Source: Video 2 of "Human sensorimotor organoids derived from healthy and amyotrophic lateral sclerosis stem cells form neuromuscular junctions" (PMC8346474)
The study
The authors differentiate human induced pluripotent stem cells (iPSCs), from healthy controls and people with amyotrophic lateral sclerosis (ALS), into spheres. After a week these are plated and grown as adherent cultures for up to 15 weeks. The aim is to obtain neurons and skeletal muscle together in one culture and to compare control and ALS lines.

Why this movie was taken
It belongs to the basic description of skeletal muscle in the older cultures, at about 8 weeks or later. It is a single panel of live, unlabelled culture in grey-scale transmitted light (brightfield or phase contrast; which one is not stated for this movie). There is no fluorescent marker, so grey levels reflect only how cells and fibres absorb or scatter light. The paper says muscle fibres can be recognised in brightfield. No drug or light stimulation is mentioned for this movie. The iPSC line, its genotype and the frame interval are not stated, and no clock is printed. Scale bar 1000 µm.

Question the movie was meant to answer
What, if anything, does the skeletal muscle in an unstimulated culture do over time, and where in the field?

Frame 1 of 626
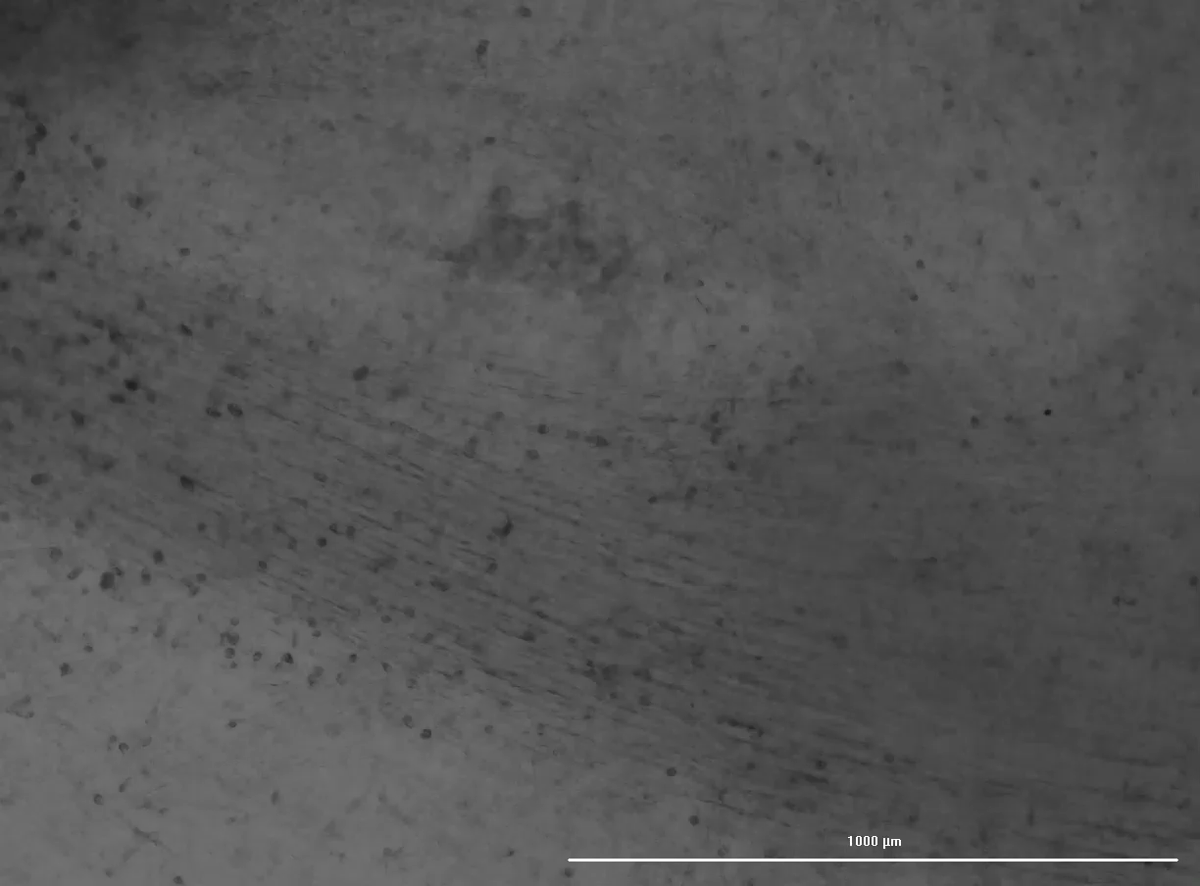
The culture has built a broad tract of elongated, parallel fibres, most likely skeletal myotubes, which crosses the roughly 2 mm field as a band several hundred micrometres wide and fans out at one end. Such fibres form when myogenic progenitors derived from the iPSCs align and fuse into multinucleate cells that assemble sarcomeres. When the membrane of a mature fibre depolarises, the sarcoplasmic reticulum releases calcium, actin and myosin slide, and the fibre shortens along its axis. The trigger can be acetylcholine from a motor neuron or the fibre's own spontaneous firing, and both are possible here because neurons differentiate in the same dish.

Thinner, paler areas flank the tract. Rounded cells lie scattered over it, crowding toward its other end; they could be unfused, dying or loosely attached cells. The dense clump beside the tract may be a cell aggregate, possibly neuronal, but without markers its identity is open.

The movie asks whether this muscle moves without stimulation, and whether fibres act singly or together. One frame cannot show whether they are resting or contracted, so it serves as the reference: the shared alignment means any contraction should pull attached cells along the band, with neighbouring tissue dragged passively.

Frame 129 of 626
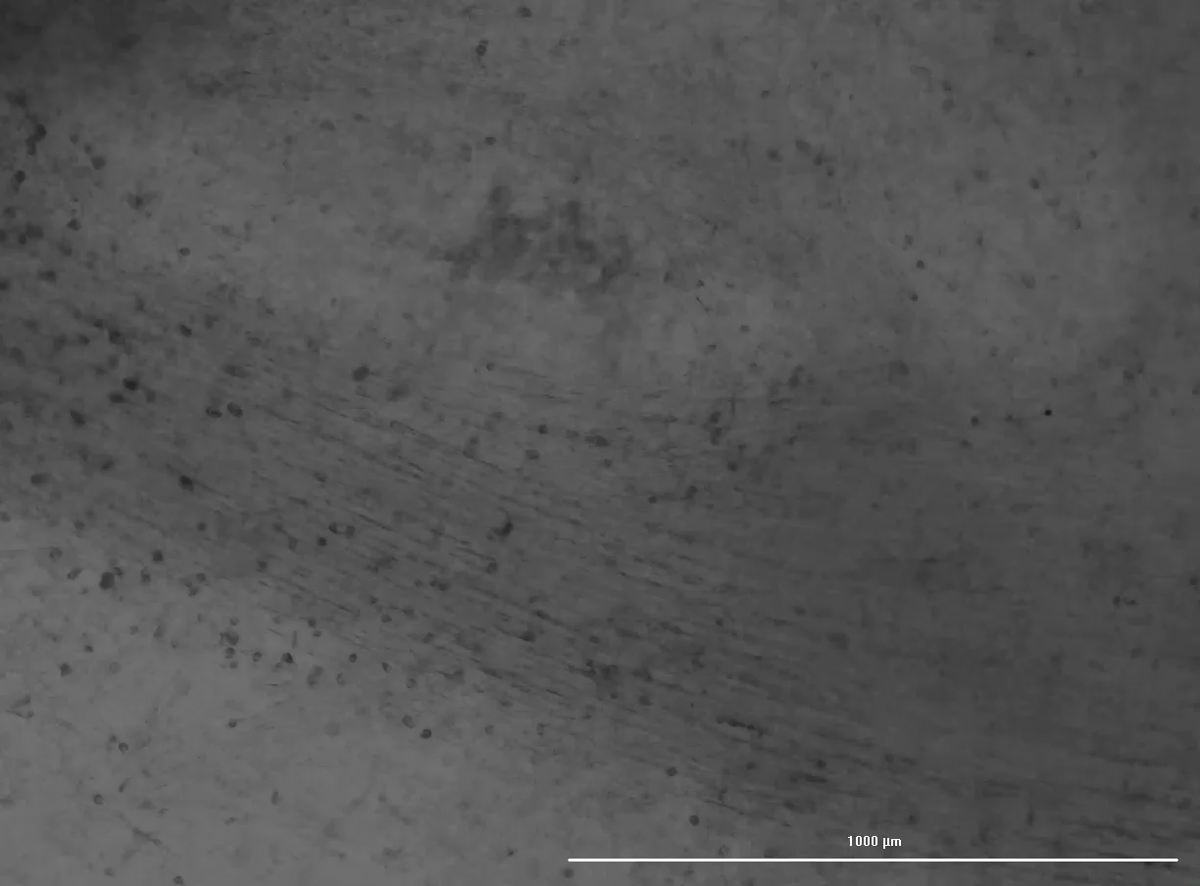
The muscle tract shows no visible contraction over this interval. Its fibres keep the same length, spacing and direction at each moment sampled, and the rounded cells on and beside them hold their positions, as does the dense clump. Because those cells would be carried along by a shortening fibre, their stillness argues against a sustained or large-scale pull.

The simplest reading is that the fibres are relaxed, with the sarcoplasmic reticulum holding its calcium and few cross-bridges cycling. A steady contraction held since the start is less likely but not excluded, since we have yet to see the tract in another state. Quiet muscle does not mean it lacks excitability or innervation: it may simply not have fired. A single twitch could also fall between the sampled moments, so this is not proof of continuous rest. The rounded cells' failure to drift suggests they are attached or settled rather than floating.

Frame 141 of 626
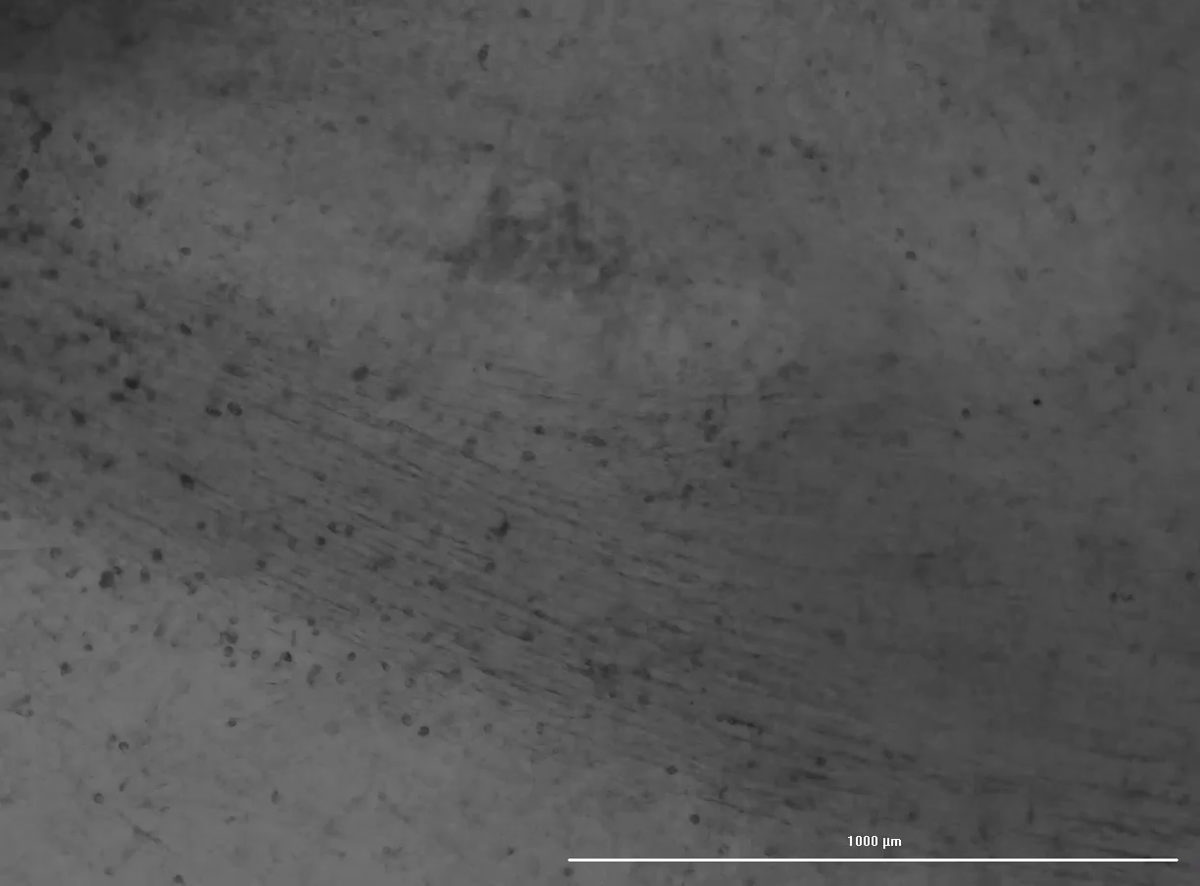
Part of the culture is now contracting. The first sign is a faint one: some six frames before the end, the fibres of the mid-tract slide together by about 2 µm toward the crowded end, while everything else is still at rest. Then, in the last few frames, cells beside the fanned-out end are drawn up to 20-30 µm toward the clump, those at the crowded end edge the other way by only a few micrometres, and a cell above the clump shifts down toward it. This inward convergence, far too fast for cell migration, indicates local shortening and rules out drift of the whole field. Calcium-triggered cross-bridge cycling is the likely cause.

The largest movement lies along the upper edge of the tract and in the paler flank, so the active fibres may include some barely visible there, with other tissue dragged passively. The most obvious fibres moved first but are not yet the main movers; a few of them may have twitched weakly before the larger group fired. Many neighbours moving together suggests a group of fibres firing, but whether motor neurons or the muscle itself started it remains open. The earlier state now looks relaxed, at least here.

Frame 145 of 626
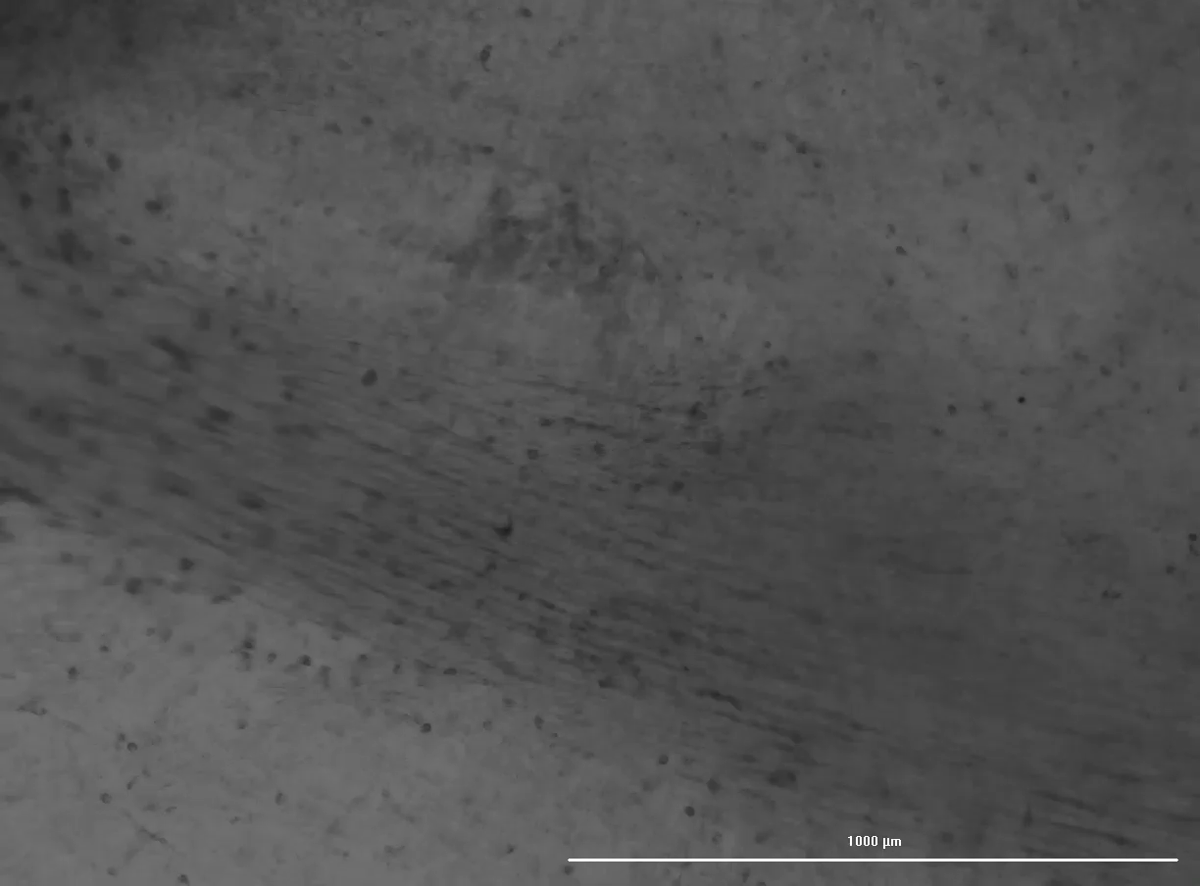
The contraction has spread into the main tract, which is now shortening strongly from both ends within only four frames. Cells near its crowded end, which had barely moved before, are pulled inward along the fibres by roughly 100-150 µm inside the band. At the other end the tract's own lower fibres are drawn in the opposite direction by about 50-65 µm, while cells in the upper flank beside them move another 20-25 µm. The crescent-shaped cell in mid-tract hardly moves, so the two pulls converge near it. Cells in the paler area below shift too, but less with distance from the tract, as expected if they are dragged passively.

The obvious fibres are therefore active along their visible length, more strongly on the crowded side. Probably more fibres have been recruited, each releasing calcium and cycling cross-bridges. Shared motor-neuron input could synchronise them, as could excitation spreading between muscle cells; the frames cannot separate these. Blurring at the crowded end may reflect fast movement or tissue lifting out of focus, so displacements there are approximate.

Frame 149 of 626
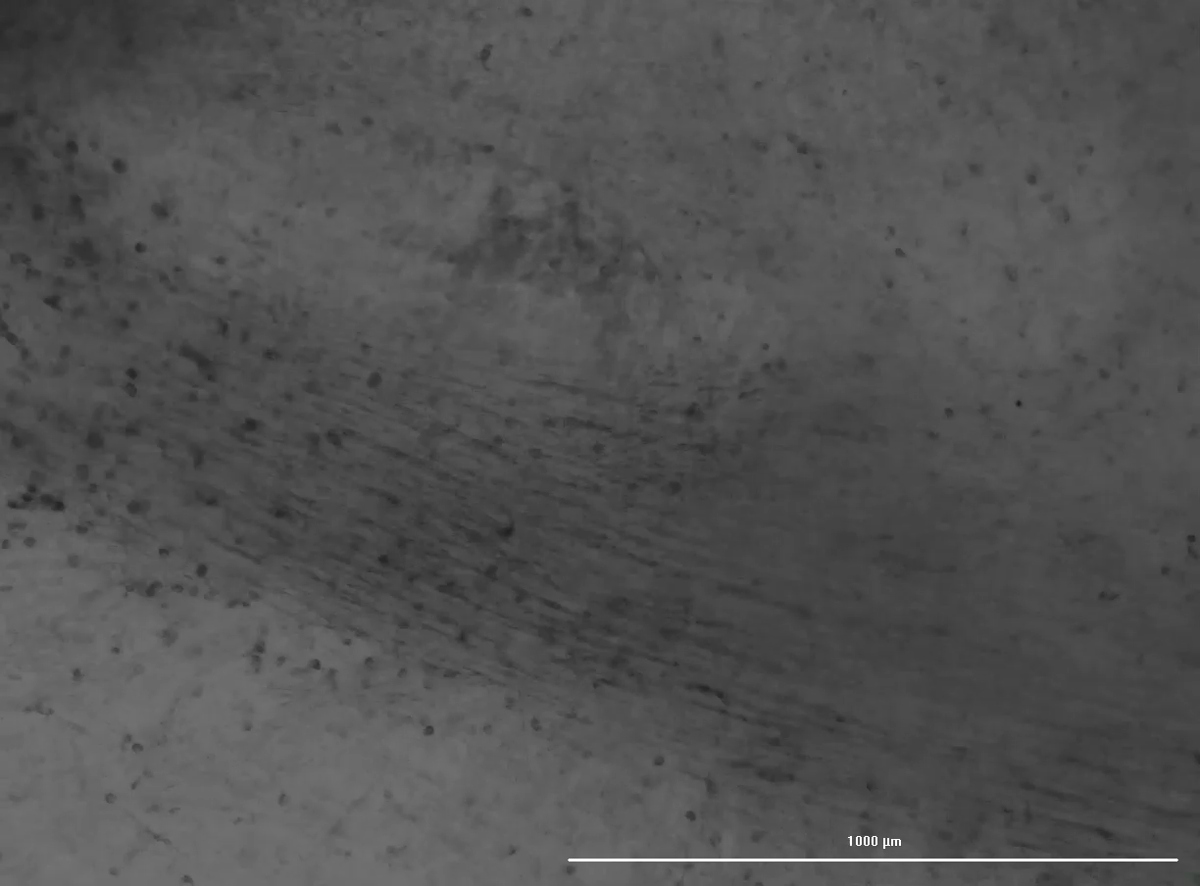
The muscle tract is still shortening, but the pull is easing at both ends, so the contraction is probably nearing its peak. Cells in the core of the crowded end travel roughly 50 µm further inward along the fibres, less than the fastest movement seen before. The lower fibres at the fanned-out end are drawn another 20 µm or so the opposite way, and the flank cells above them only several micrometres. The crescent-shaped cell again stays almost still, and the stretch between it and cells near the crowded end shortens by about a tenth. New cells also enter the field at that end, so the moving tissue extends beyond view.

The core now outpaces the tract's upper edge and the paler area below, which suggests that core fibres generate most of the force and drag their surroundings. Cross-bridges are probably still cycling on raised calcium, with shortening slowed as stretched tissue and attachments resist. No cell has begun to return, so relaxation is not yet visible. Sharper cell outlines fit slower motion, though a focus change could contribute.

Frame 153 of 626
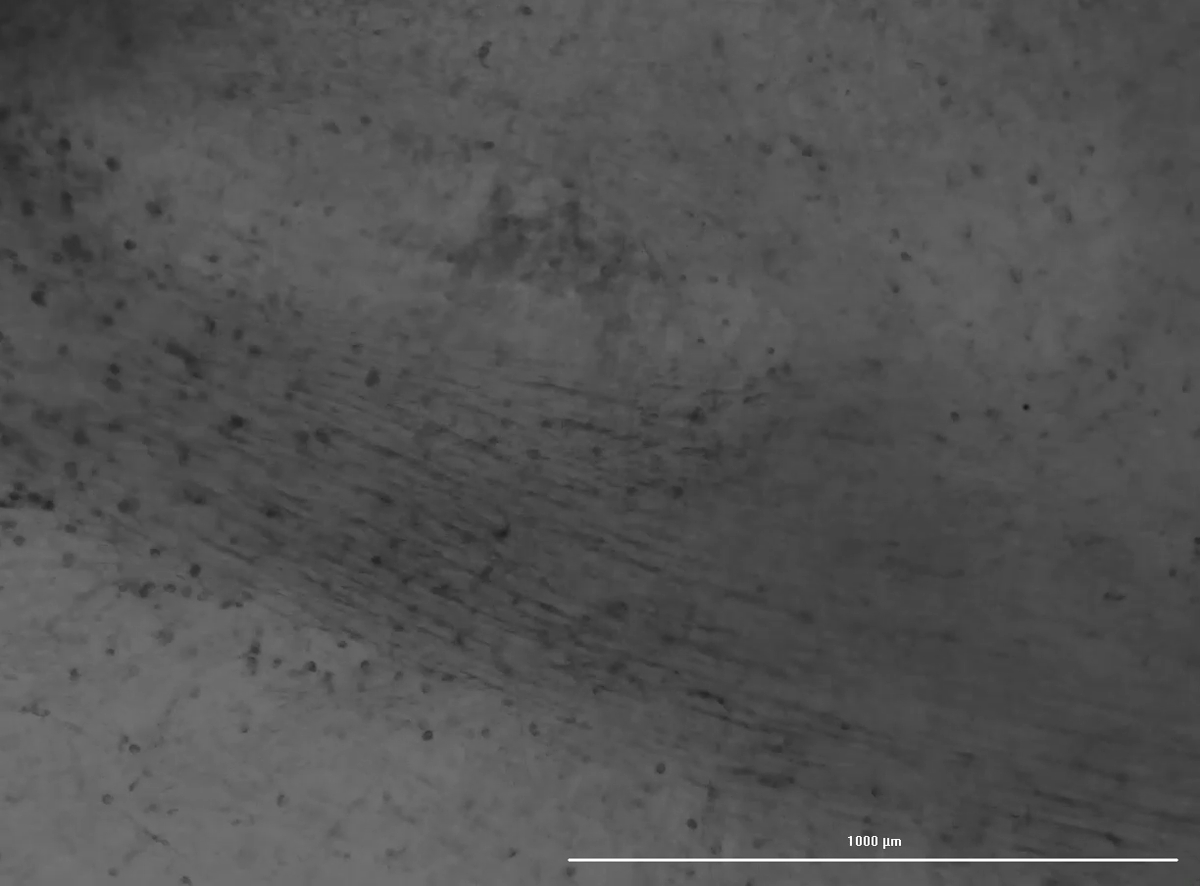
The contracted tract has begun to relax, so the contraction peaked around the previous frame. Cells in the core of the crowded end move outward along the fibres by about 15-30 µm, most in its outer, upper part, and some that had been pulled into view leave again. Those at the fanned-out end, both in the flank and in the tract's lower fibres, go back about 12-15 µm the other way, while the crescent-shaped cell shifts less than 10 µm.

Both ends recoil from the same mid-tract region they were drawn toward, with the greatest movement again in the core, which supports this as the main force-producing zone. Muscle cannot push itself longer: probably calcium is being pumped back into the sarcoplasmic reticulum, cross-bridges are detaching, and stretched surrounding tissue is pulling the fibres out. The return is only a fraction of the earlier displacement, so relaxation is still incomplete. It also shows that the shortening is at least partly reversible.

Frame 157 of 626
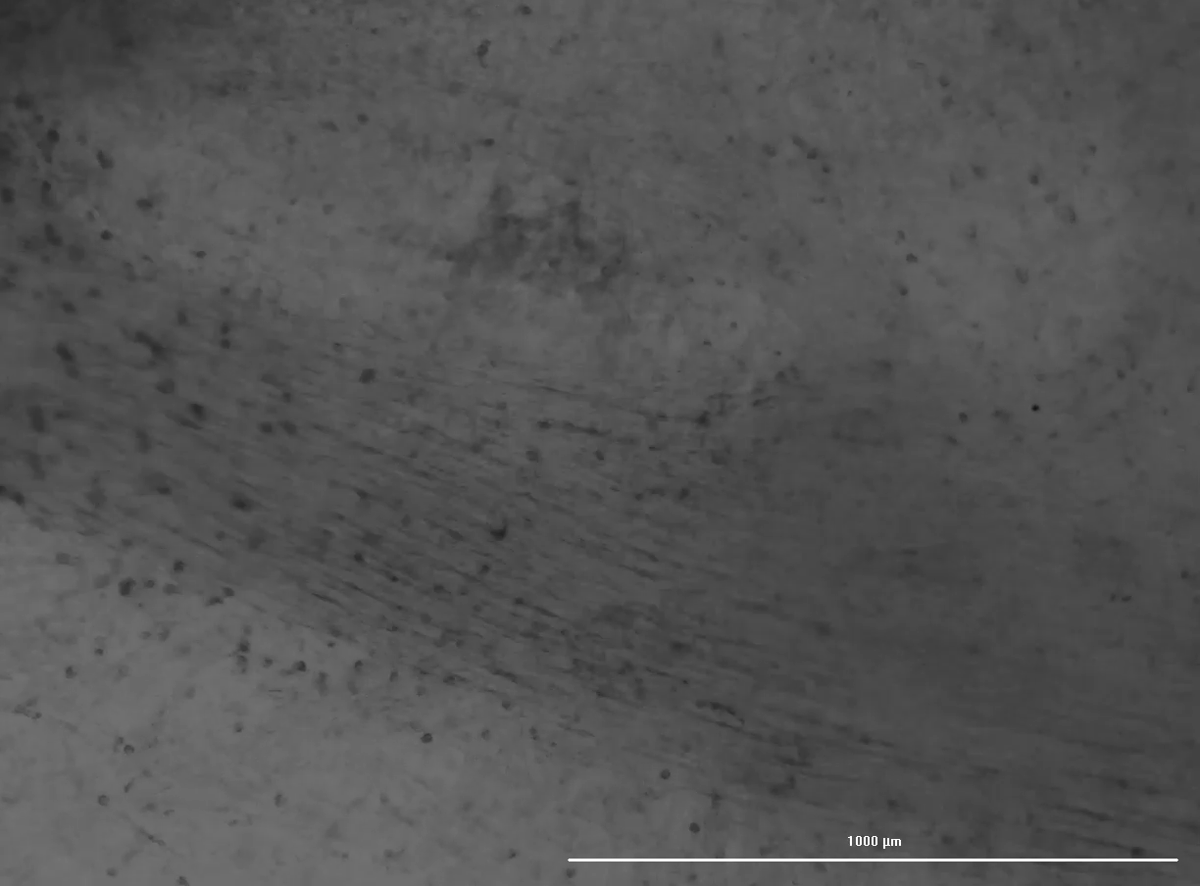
The tract is relaxing faster and at both ends, so force is now falling quickly. Cells in the core of the crowded end slide outward along the fibres by about 50-65 µm, more than twice the previous step. At the fanned-out end the tract's lower fibres go back about 30-45 µm the other way and the flank cells about 15 µm. The core has regained a little under half of its earlier displacement and the fanned-out end a little over half.

The crescent-shaped cell moves only slightly, while the stretch between it and a pair of core cells lengthens by about 12-14%. Cells farther out along the lower core travel about as far as that pair, but those along the upper core go farther, up to about 75 µm. Much of the re-extension, and probably of the shortening, therefore lies in this stretch, continuing outward in the upper fibres. The acceleration fits cross-bridges detaching as the sarcoplasmic reticulum takes calcium back up, letting stretched tissue recoil. Cells at the tract's lower edge return only 20-30 µm and those farther below 10 µm or less, as expected of passively dragged tissue.

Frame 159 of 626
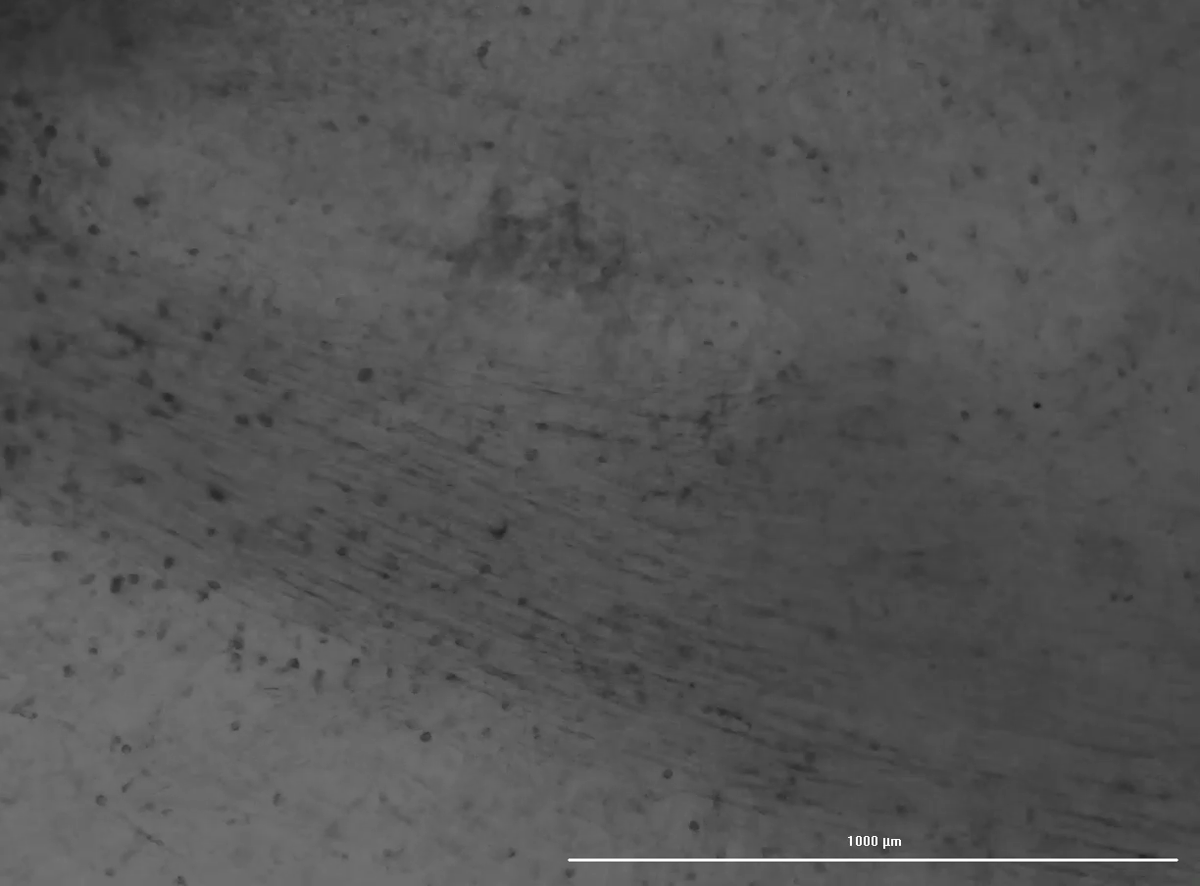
The tract is still relaxing at both ends, fastest at the crowded one. In only two frames, core cells at the crowded end slide outward along the fibres by another 40-45 µm, while the lower fibres at the fanned-out end lengthen by about 10-15 µm the other way and the flank cells above them by about 4 µm.

The crescent-shaped cell hardly moves, and its distance to the core pair grows by about another 10%. Upper core cells beyond the pair move slightly farther, so this stretch again provides most of the lengthening. Cells at the lower edge move only 15-20 µm, as expected of dragged tissue. By summing steps, the core has regained about 70% of its displacement and the lower fibres at the other end about the same, so the two ends keep pace when scaled to how far each was pulled.

Probably few cross-bridges still hold tension as calcium returns to the sarcoplasmic reticulum. The flank cells lag, with about 40% still to go, and edge slightly toward the clump as they return; some fibres on that side may therefore still hold or be regaining tension.

